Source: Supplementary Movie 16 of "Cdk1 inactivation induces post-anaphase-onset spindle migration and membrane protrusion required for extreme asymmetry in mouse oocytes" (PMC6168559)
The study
The authors film live mouse oocytes, removed from their follicles, during the first meiotic division, and use drugs to test what the kinase Cdk1, the spindle and actin each do in it.

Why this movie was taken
It belongs to a set with control and drug-treated oocytes. This oocyte was given nocodazole (depolymerises microtubules) about 6 h after germinal vesicle breakdown (GVBD), when most spindles lie near the cortex, and then flavopiridol (Cdk1 inhibitor). Single panel: brightfield of the whole oocyte merged with maximum projections of fluorescence. Red is chromosomes (H2B-RFP); green is microtubules (SiR-Tubulin); these colours are taken from the companion movies, as this movie's own legend was not available. Confocal stacks span 50 µm in 3.5 µm steps, every 5 min. The printed clock is hours:minutes after GVBD, 06:00 to 25:15. The last frame is black apart from the clock. No scale bar is visible in the two frames checked.

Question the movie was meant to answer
After nocodazole, how do the chromosomes, any microtubule signal and the oocyte's outline behave over time when Cdk1 is inhibited?

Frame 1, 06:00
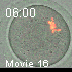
This mouse oocyte is held in meiosis I, with condensed chromosomes but no recognisable spindle. Normally Cdk1–cyclin B keeps the chromosomes condensed while microtubules build a barrel-shaped spindle, which actin helps carry to the cortex. Once the bivalents are attached, APC/C destroys securin and cyclin B. Homologues then separate, Cdk1 activity falls, and the cortex pinches off a small polar body around one chromosome set. In other work, chromatin close to the cortex also organises the actin cap there through Ran-GTP.

Nocodazole removes the microtubules, and the unattached kinetochores should keep the checkpoint on and Cdk1 high. Flavopiridol then lowers Cdk1 activity directly, asking what that fall can drive in the chromosomes and cortex without a spindle.

At 6 h, H2B-RFP marks one irregular cluster with projecting arms, not a metaphase plate, as expected when bivalents lose their microtubule support. The cluster sits off-centre, nearer one side of the cortex but still separated from it, probably where the spindle had migrated. SiR-Tubulin shows no barrel or asters; the mixed signal on the chromosomes could be residual tubulin or channel overlap. The oocyte is smoothly round, with no furrow or polar body, so its cortex shows no sign of contraction. Whether flavopiridol is already acting cannot be told from this frame.

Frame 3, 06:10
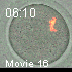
The chromosomes are being rearranged as a group without a spindle, and they do not separate into two sets. Over ten minutes the H2B-RFP cluster draws in the arm that reached toward the cortex and becomes a narrower, curved band, open on the cortical side. One projecting piece, probably a bivalent, looks nearly detached at 06:05 but is again continuous with the rest at 06:10. With no visible spindle fibres to pull on them, loosely held bivalents are probably being shifted by the actin-filled cytoplasm or by adhesion between neighbouring chromosomes. Rotation of the cluster could also narrow it in projection.

The chromosomes remain distinct and compact, so they give no sign of decondensing, as would be expected later if Cdk1 activity falls. The cluster's centre stays the same distance from the oocyte's centre, so it is reshaping and not travelling. The overlying cortex keeps its gentle curve, with no new flattening, furrow or protrusion, so it shows no response to the chromosomes yet.

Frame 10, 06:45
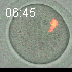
The chromosomes are gathering into a tighter mass, still without separating into two sets. Until about 06:30 the H2B-RFP cluster only flexes, its lower arm reaching out and folding back. From 06:35 the arms merge, and by 06:45 most chromatin forms a rounded, more even mass on the cortical side, trailing one tail into the cytoplasm. Individual bivalents can no longer be picked out. Flavopiridol is known to make chromosomes cluster as it forces mitotic exit in vertebrate cells, where the Ki-67 brush on their surfaces collapses (PMC8786303), so this is probably the first visible effect of falling Cdk1 activity. Pushing by cytoplasmic actin, or a band turning end-on, could look similar. Decondensation is not evident.

The cortex facing the chromosomes becomes flatter between 06:40 and 06:45, while the opposite side keeps its curve. Chromatin may be signalling locally to cortical actomyosin through Ran-GTP: in other work, chromosome clusters in nocodazole-treated MII oocytes still polarise the cortex they lie against (PMC3690527). Actin is not labelled here. The chromatin lies only marginally closer to the cortex, and no furrow or protrusion has formed.

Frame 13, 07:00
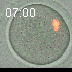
The chromosomes complete their gathering into one compact group, and that group edges toward the nearby cortex without dividing. The tail of H2B-RFP chromatin broadens and shortens by 06:50 and has merged into the mass by 06:55. At 07:00 the chromatin is a short, lumpy oval lying roughly along the cortex. No arms have re-emerged, which favours real clustering over a band merely turning end-on, though projection cannot exclude rotation. The chromatin stays bright and sharp-edged, so it has not visibly decondensed.

The gap to the cortex narrows slightly, mostly because the inner, trailing chromatin catches up. SiR-Tubulin still shows no asters or fibres, so this movement probably relies on actin: in other work, cytoplasmic actin flows and myosin can carry oocyte chromosomes outward. Reduced Cdk1 activity may be permitting it, but a few micrometres could also be drift. The facing cortex remains flattened, with no bulge or furrow.

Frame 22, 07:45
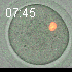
The chromosomes finish contracting into a single rounded mass, still with no separation into two sets. Most of the shortening happens by 07:10, and the H2B-RFP oval is only slightly elongated by about 07:30. A SiR-Tubulin-channel signal on the chromosomes becomes more concentrated as they pack, without gaining fibres or asters, so it may be residual tubulin gathered along with them, or channel overlap. This compaction fits chromosome surfaces adhering as Cdk1 activity falls. Collapse from loss of spindle support alone is less likely: in a companion oocyte that also lacks a spindle (its treatment is not stated), chromosomes stay scattered and distinct for eight hours. The mass here stays bright, lumpy and sharp-edged, so it shows neither clear decondensation nor evidence of a re-formed nucleus.

The chromatin also moves back inward, mainly after 07:20, and its gap to the cortex widens from about 6 to 12 hundredths of the oocyte's diameter. The outward move noted at 07:00 was therefore probably drift or shape change, not sustained actin-driven transport. The facing cortex stays flattened until about 07:40 and may ease slightly by 07:45. No bulge or furrow forms, whereas companion oocytes that keep a spindle protrude within about half an hour of flavopiridol.

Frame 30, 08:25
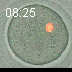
The single chromatin mass keeps moving inward, drifting slowly and fairly steadily by about a twentieth of the oocyte's diameter. The gap to the cortex widens even allowing for small whole-cell shifts, so the retreat noted at 07:45 is sustained. Neither SiR-Tubulin fibres nor asters are visible, so cytoplasmic actin or flow is the likelier driver; in prophase oocytes, actin-dependent forces can centre the nucleus. Passive drift remains possible.

From 07:50 a small H2B-RFP knob, probably a bivalent, juts toward the cortex, narrows by 08:10 and is gone by 08:25, leaving a smoother oval. It was either drawn into the mass or turned out of view. The chromosomes therefore still looked condensed and partly distinct up to 08:20, and the mass has not expanded as it would in a decondensing nucleus.

The facing cortex looks slightly straighter, with a blunt corner at its lower end. As the chromatin recedes, this is probably not a response tracking its proximity, though a lasting local contraction could persist. No furrow or polar body forms.

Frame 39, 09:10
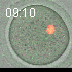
The oocyte nearly settles, with one compact chromatin mass and no division, but the chromatin starts to broaden at the end of the interval. The H2B-RFP mass keeps its size until about 08:55, then widens by roughly 5% in mean diameter by 09:10. It stays bright and lumpy, with a sharp edge. Small bumps come and go on its outline, and a faint one faces the cortex at 08:50 and again at 09:10. Chromosome ends therefore probably still project from the mass, and the knob lost at 08:25 may only have turned out of view. So small a change could be the first loosening as Cdk1 activity falls, or rotation.

Inward movement slows: the mass shifts only about two hundredths of the oocyte's diameter, mostly sideways along the cortex, which weak cytoplasmic flow or drift could produce. No SiR-Tubulin fibres or asters are visible, but the diffuse signal in the cytoplasm has risen slowly since 06:00 and now exceeds that outside the cell. This could be dye accumulating or tubulin too fine to resolve. The facing cortex remains mildly flattened without tightening into a furrow, which suggests a stable shape rather than active contraction.

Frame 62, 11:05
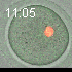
The chromatin is loosening slowly, but it stays as one mass and the oocyte still does not divide. The H2B-RFP mass broadens steadily through the interval, by about a tenth in both length and width, or some 4 to 5% per hour, without reaching a plateau. Early decondensation as Cdk1 activity falls is a likely explanation, because rotation would not lengthen both axes together. A bivalent folding in could add to it. The mass remains bright, lumpy and sharp-edged, with no smooth nuclear outline.

A knob facing the cortex reappears at 10:20 to 10:25 and is gone by about 10:45, so at least one bivalent probably still projects and the chromatin is not fully fused.

After whole-cell drift is allowed for, the mass creeps a few hundredths of the oocyte's diameter, sideways and inward. Cytoplasmic actin or passive drift is the likelier cause, because SiR-Tubulin shows no fibres or asters. The tubulin-channel signal on the chromosomes weakens as the mass broadens, while the diffuse cytoplasmic signal keeps rising. The facing cortex stays flattened with no furrow or bulge, so any fall in Cdk1 has not yet triggered visible polar body formation.

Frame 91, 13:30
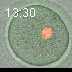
The chromatin is slowly expanding as one mass, which strengthens the case for decondensation. After a short pause to about 11:30, the H2B-RFP mass gains roughly a tenth in mean diameter by 13:30, continuing the earlier broadening. Growth in both directions for over four hours is hard to explain by rotation alone, although out-of-plane spreading could contribute. Falling Cdk1 activity would let condensin-compacted chromosomes relax. The outline is still lumpy and sharp, with no smooth nuclear boundary, so nuclear re-formation is not evident.

The mass also creeps toward the oocyte's centre by about four hundredths of its diameter, while the cell itself barely shifts. This continues the inward trend and makes random drift less likely. Actin-dependent centring is a plausible guess: in mouse oocytes a gradient of actin-vesicle activity pushes large objects inward, in prophase and also in meiosis I (PMC7054987). SiR-Tubulin forms no fibres or asters, although its diffuse cytoplasmic signal goes on rising and a few bright specks appear. The flattened cortex is unchanged, with no furrow or polar body: loosening chromatin has not been accompanied by division.

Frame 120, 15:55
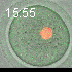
The chromatin is now rounding into what is probably a single nucleus, with no chromosome separation or division. The lumpy H2B-RFP oval widens by about a sixth while lengthening only slightly. By about 14:40 it is nearly circular, and after 15:05 its growth slows but does not stop. It also becomes more even, with no projecting bivalents, and by 15:55 it is slightly dimmer per unit area, as chromatin spread over a larger volume would be. Growth with smoothing and thinning fits decondensation inside a re-forming nuclear envelope, as expected when low Cdk1 activity lets phosphatases reverse its phosphorylations. The envelope is unlabelled, so tight fusion of relaxed chromosomes remains possible.

The mass's centre shifts inward by another two hundredths of the oocyte's diameter, mostly because its inner side expands. This need not be active transport, although actin-dependent centring is still plausible. SiR-Tubulin shows no fibres or asters, so the rounding needs no visible microtubule array. The nearby cortex stays mildly flattened, with no furrow or polar body: the chromatin appears to be leaving its M-phase state while the cortex remains undivided, perhaps because it lacks a spindle and close chromatin to localise contraction.

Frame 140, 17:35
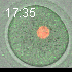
The oocyte is now holding a single, probably re-formed nucleus and moving it toward the cell centre, without dividing. The H2B-RFP body stays evenly filled and almost circular. Its expansion slows to about 2% in diameter per hour, half the earlier rate, and its signal per unit area falls while the total stays level, so the same chromatin is still spreading out. At about a fifth of the oocyte's diameter, with no bivalent arms, it fits decondensed chromatin kept in M-phase exit by low Cdk1 activity. A nuclear envelope is still only inferred.

After whole-cell drift is allowed for, the nucleus moves inward by two to three hundredths of the oocyte's diameter, mostly after 16:30. Its outer side now retreats from the cortex too, so this is real displacement, unlike the expansion-dominated shift at 15:55. SiR-Tubulin shows no fibres or asters, only a diffuse, increasingly speckled cytoplasm, which leaves actin-dependent centring as the likelier driver, although cytoplasmic flow could contribute and actin is unlabelled. The nearby cortex remains mildly flattened, with no furrow or polar body.

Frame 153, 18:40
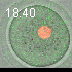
The oocyte is holding its single, probably re-formed nucleus in place, and the inward movement described at 17:35 has paused. The nucleus and the whole cell shift together by about two hundredths of the oocyte's diameter, almost all between 18:30 and 18:40. The nucleus therefore stays off-centre, at the same distance from the nearby cortex. If actin-dependent forces are centring it, they act intermittently or are now balanced; a pause also fits slow cytoplasmic flow or drift.

The H2B-RFP body stays evenly filled and nearly round, with no arms re-emerging. Averaged over several frames it is still growing by about 2% in diameter; the larger widening at 18:40 is mostly one frame's ragged edge. Slow expansion without recondensation suggests Cdk1 activity remains low. SiR-Tubulin still shows no fibres or asters, though the diffuse cytoplasmic signal keeps climbing. The mildly flattened cortex forms no furrow or polar body.

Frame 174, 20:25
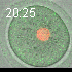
The oocyte moves its single, probably re-formed nucleus unsteadily toward the cell centre, still without dividing. Once whole-cell drift is allowed for, the nucleus first slips outward by about a hundredth of the oocyte's diameter, around 19:25 to 19:40. It then moves inward by three to four hundredths to 20:25, its most central position so far. The net shift is only about two hundredths, partly sideways. This back-and-forth motion fits weak actin-dependent centring or slow cytoplasmic flow. SiR-Tubulin still shows no fibres or asters, so no visible microtubule array is moving it, although the cytoplasmic signal grows stronger and more speckled.

The H2B-RFP body continues to expand, by about 4 to 5% in diameter, while its signal per unit area falls and the total hardly changes. That points to the same chromatin thinning out more than to fading of the label. With no arms reappearing, decondensation is still progressing, as expected if Cdk1 activity remains low. The cortex keeps its mild flattening and forms no furrow or polar body, so hours of apparent M-phase exit have not been enough to start visible division here.

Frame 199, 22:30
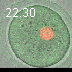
The oocyte now moves its single, probably re-formed nucleus back toward the nearby cortex, reversing the inward motion seen up to 20:25. Once whole-cell drift is allowed for, the nucleus moves outward by five to six hundredths of the oocyte's diameter: about half by 21:25, then a small slip back, then the rest mostly after 22:00. This undoes several hours of centring, so the earlier inward trend now looks less like persistent directed transport. Fluctuating actin-driven cytoplasmic flow is a plausible cause, because SiR-Tubulin still shows no fibres or asters, but actin is unlabelled and passive drift remains possible.

The H2B-RFP body stays round with no arms, and for these two hours its diameter hardly changes, so chromatin shows no sign of recondensing and expansion has paused. From 21:30 its rim sometimes looks more distinct than its interior. This could reflect chromatin lying against an envelope, but the pattern is close to the noise. The cortex forms no furrow or bulge as the nucleus approaches, probably because the nucleus is still too far away or the cortex no longer responds.

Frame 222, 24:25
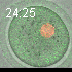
The oocyte continues to move its single, probably re-formed nucleus outward, toward and along the mildly flattened cortex, in steps. Relative to the cell, the nucleus shifts by four to five hundredths of the oocyte's diameter. It steps outward by 22:50, wavers and slips back by 24:05, then moves quickly outward and sideways to 24:25. Such stop-and-go motion, after earlier inward movement, fits fluctuating cytoplasmic forces better than steady centring. Actin is a plausible but unlabelled source, and SiR-Tubulin still shows no fibres or asters, only brighter, speckled cytoplasm.

The H2B-RFP body stays round and free of arms. It widens by about 3% in diameter and dims slightly per unit area, so slow spreading of the chromatin has resumed; there is no sign of recondensation, and Cdk1 activity probably remains low. Its rim looks uneven in some frames but not at 24:25, which weakens the rim hint at 22:30 as evidence for an envelope.

The cortex forms no bulge or furrow as the nucleus nears it. Chromatin may still be too far away to signal there, or the cortex may no longer respond.

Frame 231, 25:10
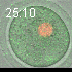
The oocyte moves its single, probably re-formed nucleus sideways along the flattened cortex and then slightly inward, without dividing. After whole-cell drift is allowed for, the nucleus shifts by about four hundredths of the oocyte's diameter. The fastest part, to 24:40, runs along the cortex with no retreat from it; only afterwards does it move one to two hundredths inward. This change of direction strengthens the case for fluctuating cytoplasmic forces, possibly actin-driven, over steady transport. SiR-Tubulin still shows no fibres or asters, though its diffuse, speckled cytoplasmic signal is now about three times its 06:00 level.

The H2B-RFP body keeps its roundness, with no arms, at nearly a quarter of the oocyte's diameter. A darker patch inside it around 25:00 does not persist, so it is not good evidence of a nucleolus. The cortex remains smooth, with no furrow or polar body.

By the end, this oocyte appears to have left M phase with its chromosomes undivided, probably because low Cdk1 activity relaxed the chromatin, while cortical division never visibly began. A missing spindle or distant chromatin could explain that, but this movie cannot separate them, and flavopiridol also inhibits other Cdks.

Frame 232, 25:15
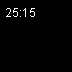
The oocyte's state at 25:15 is unknown, because this last frame holds only the clock: brightfield, H2B-RFP and SiR-Tubulin all vanish together, which marks the end of the recording and not cell death or loss of chromatin.

The last biological evidence is therefore 25:10, when the oocyte was intact and undivided, with one round, probably re-formed nucleus lying off-centre, no SiR-Tubulin fibres or asters, and no furrow or polar body. Over about 19 hours the chromosomes clustered, then slowly expanded and rounded as one set, which fits M-phase exit under Cdk1 inhibition without a spindle to separate homologues. Whether the cortex failed to divide because it lacked microtubules, nearby chromatin or another Cdk-dependent signal needs the companion control and single-drug movies. An envelope marker and an actin label would test the inferred nucleus and the proposed cytoplasmic forces.

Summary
In meiosis I, Cdk1 activity keeps chromosomes condensed while a microtubule spindle positions and separates homologues. Its fall permits M-phase exit, normally together with polar body formation. Here nocodazole removes the spindle and flavopiridol lowers Cdk1 activity.

At 06:00 the oocyte holds an irregular, off-centre cluster of condensed chromosomes and shows no spindle. The chromosomes gather into one mass by 06:55–07:10 and round up by about 07:30. The mass moves inward from 07:20, fastest until about 08:30. From about 09:00 it expands, by some 4% in diameter per hour. By 14:40–15:05 it is smooth, nearly circular and without visible arms, probably a single decondensed nucleus. Expansion then slows but, apart from a pause at 20:25–22:30, continues to the end while the H2B-RFP signal thins. Its diameter rises from about a seventh of the oocyte's at 07:45 to a fifth by 15:00 and nearly a quarter at 25:10. The body moves toward the cell centre until 20:25, with pauses, then outward until 24:25, then mainly sideways. Cytoplasmic actin could move it, but actin is unlabelled. The oocyte never divides. The frame at 25:15 holds no image.

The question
The movie answers this partly. The chromosome and outline behaviour is clear: chromatin clusters without separating (06:00–07:45), slowly expands (09:10–13:30), and persists as one round body (15:55–25:10). The oocyte stays almost round. The cortex facing the chromatin flattens at about 06:45 and stays mildly flat, with no furrow or polar body. SiR-Tubulin shows no recognisable spindle, asters or fibres. Its signal on the chromosomes fades from about 08:00, while the diffuse cytoplasmic signal rises throughout, about threefold by 25:10. Small or sparse microtubules cannot be excluded.

Cause is less certain. In a companion oocyte without a spindle (Movie 14; treatment not stated in the legends available), chromosomes stay scattered, distinct and near the cortex for eight hours, so clustering and expansion are probably due to Cdk1 inhibition and not to spindle loss alone. Companion oocytes given flavopiridol with a spindle present protrude within about 10 to 30 min, so the missing spindle is a good candidate for the lack of protrusion here. Still, flavopiridol hits other Cdks, its addition time is not shown, and each condition is one oocyte. Envelope re-formation is inferred.

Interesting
1. The chromosomes cluster about two hours before they begin to expand. Flavopiridol also clusters chromosomes in vertebrate mitotic cells, with collapse of the Ki-67 surface brush (PMC8786303). Adhesion and decondensation may respond at different levels of Cdk1 activity, and clustering first could favour one nucleus over several. The order is clear, the mechanism a guess. Test with a Cdk1 activity sensor, a lamin or nuclear-pore marker, and Ki-67 or BAF depletion.

2. The chromatin moves inward over hours, then reverses without visible microtubules. Actin-vesicle activity centres large objects in mouse oocytes, even in meiosis I (PMC7054987), so weak centring with fluctuating forces or flow on top is plausible. I am fairly sure of the movement, though drift is possible, and unsure of the driver. Test by imaging actin, tracking cytoplasmic particles in three dimensions, and disrupting actin or myosin.

3. The cytoplasmic SiR-Tubulin-channel signal rises and becomes speckled from 06:00 to 25:10, whereas in the spindle-less companion it falls. The rise is clear, its meaning is not: short microtubules regrowing, dye accumulation, drug fluorescence and autofluorescence all remain possible. Test with unlabelled and dye-only oocytes, tubulin immunostaining, EB3 imaging and fresh nocodazole.

